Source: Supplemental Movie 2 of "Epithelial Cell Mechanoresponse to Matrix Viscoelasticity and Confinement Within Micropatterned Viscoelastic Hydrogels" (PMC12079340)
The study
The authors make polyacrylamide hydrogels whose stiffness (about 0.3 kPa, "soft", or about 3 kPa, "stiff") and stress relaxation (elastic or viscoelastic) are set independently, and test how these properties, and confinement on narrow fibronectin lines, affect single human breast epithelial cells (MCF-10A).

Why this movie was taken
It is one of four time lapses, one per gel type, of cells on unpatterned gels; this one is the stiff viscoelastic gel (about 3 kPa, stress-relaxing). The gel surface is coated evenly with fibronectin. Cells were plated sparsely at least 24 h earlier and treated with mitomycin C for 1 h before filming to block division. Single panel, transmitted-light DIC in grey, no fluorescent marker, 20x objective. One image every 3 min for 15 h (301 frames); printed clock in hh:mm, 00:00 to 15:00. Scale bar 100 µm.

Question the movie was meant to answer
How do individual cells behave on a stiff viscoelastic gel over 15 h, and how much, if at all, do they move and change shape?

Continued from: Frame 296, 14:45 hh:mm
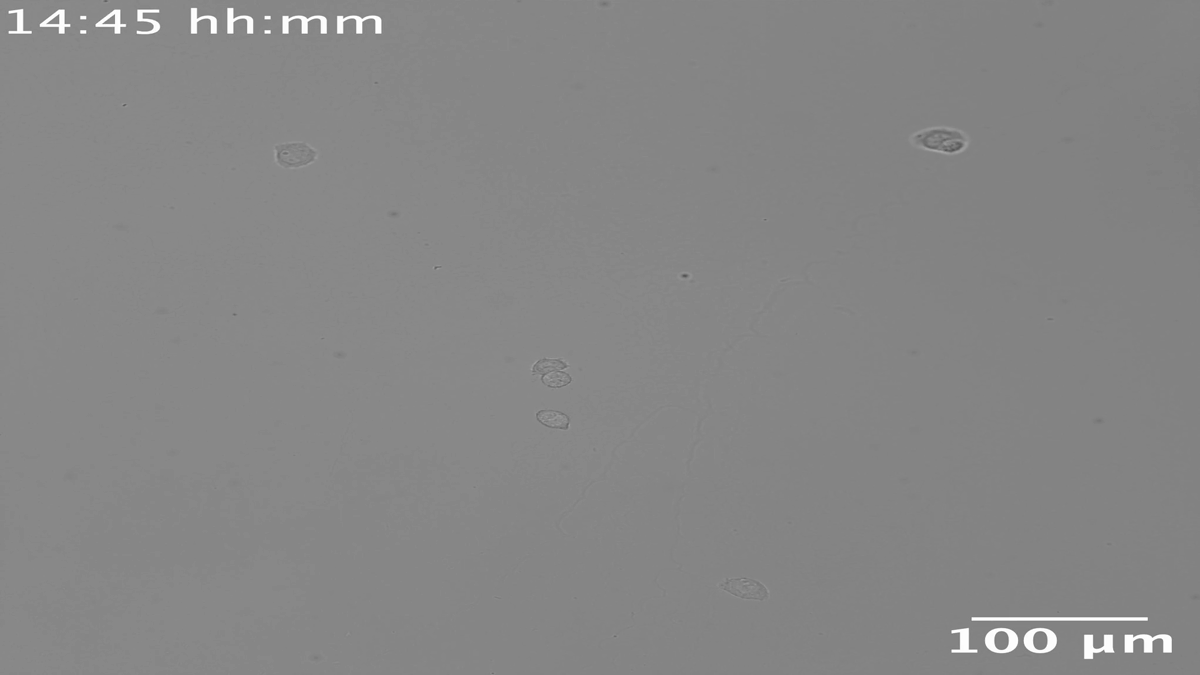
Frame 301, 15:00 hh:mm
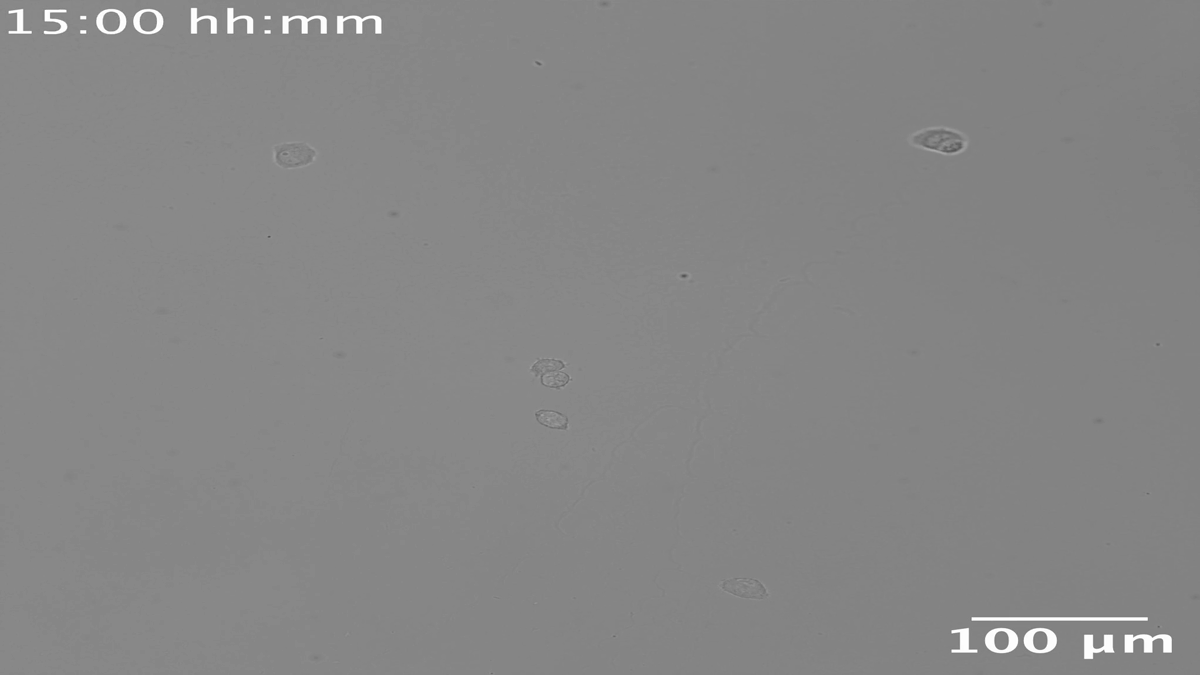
The cells finish as they have behaved for most of the movie, with their edges still active but their bodies anchored in place. Over these 15 min the bodies shift by no more than about 1 µm relative to the speck on the gel. The lower partner of the touching pair stays round, while the ragged upper one still caps it and the notch on the right remains. Cell–cell adhesion and cortical tension probably still hold this pair together. The lower central cell keeps its pointed lower right end without advancing.

The upper right cell's granular lobe persists at much the same size to 15:00, about half an hour after it appeared, while the thin margin on the opposite side extends a little further. From other work, an ordinary bleb retracts over 1 to 2 min (PMC4632591), so a contracted body behind a spreading front, a fold or a second cell is likelier.

Over 15 h, this stiff viscoelastic gel supports attachment, reversible reshaping and one short relocation, but no sustained migration or extensive spreading. Stress relaxation limiting traction is one plausible explanation; this movie alone cannot separate it from low intrinsic motility or mitomycin effects.

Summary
The MCF-10A cells probably hold the fibronectin through integrin adhesions, actin pushing edges outward while myosin II tension draws them in. For most of 15 h neither side wins: cells stay anchored, small (about 20 to 30 µm) and reshaping. From 00:00 to 03:48 they gain and lose pointed ends, the upper right cell wanders about 5 µm and rounds up, and the left cell relocates about 6 µm between 01:54 and 03:27, then stops. Little changes until 05:42. From about 06:00 to 09:03 the left cell flattens again, advancing two sides by a few micrometres while the others hold, and it keeps most of that area. A boundary across the upper central body, present from the first frame, looks by 09:03 like contact between two cells; they shift against each other but are still joined at 15:00. The lowest cell's taper shortens by 10:57, recovers by 12:51, then blunts. From about 14:30 the upper right cell separates into a thin margin and a compact lobe.

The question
The movie answers the descriptive question clearly for these few cells: they barely move, and change shape modestly and often reversibly. Measured against a speck on the gel, four of the five bodies finish within about 2.5 µm of their starting places and the left cell about 5 µm away; none is ever more than about 7 µm from its start. The picture appears squeezed along one axis, so these distances allow for that and the cells are rounder than they look.

The companion movies show a strong contrast. On the stiff elastic gel, well-tracked cells travel tens of micrometres to more than 100 µm, so MCF-10A cells filmed in this series are not inherently immobile; if those cells had the same mitomycin treatment, that alone does not explain the stasis either, although mitomycin can alter epithelial migration and adhesion (PMC6761181). This fits stress relaxation weakening traction on a stiff gel. In other work on 5 kPa gels, one prostate line stayed small and round on viscoelastic gel and two prostate lines moved less, but glioma cells did not (PMC7892690). However, cells on the soft viscoelastic gel also moved more than 40 µm, so relaxation by itself does not stop migration, and stiffness must matter too. Each condition is one field here, so local coating or cell health could contribute.

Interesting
1. The upper central body is two lobes from the start, which later become ragged and round respectively and shift against each other. I favour two adherent cells (moderate confidence), perhaps sisters. A division furrow normally closes within about half an hour (PMC9683116), so this is not division in progress, but an unfinished or failed one before filming is possible. Nuclear, membrane and E-cadherin labels would decide, and calcium chelation would test cadherin dependence, though it could also loosen integrins.

2. The left cell relocates about 6 µm as a compact body, stops, and only then spreads, while the lowest cell loses and regains its taper along roughly the same axis. Motility here may be short slips between anchored states, with local fibronectin or a lasting polarity axis setting where cells hold (low to moderate confidence). Paxillin imaging with traction microscopy and labelled fibronectin would separate these.

3. The upper right cell gains a granular lobe about 11 to 12 µm across with its own border within minutes around 14:30, while its opposite side thins, and both persist to 15:00. This resembles the doublet's compact-and-flat arrangement, so it could be a contracted body behind a new front, a second cell, a fold or early stress (low confidence, since focus affects contrast). Nuclear and membrane dyes, a caspase reporter and longer filming would test this.

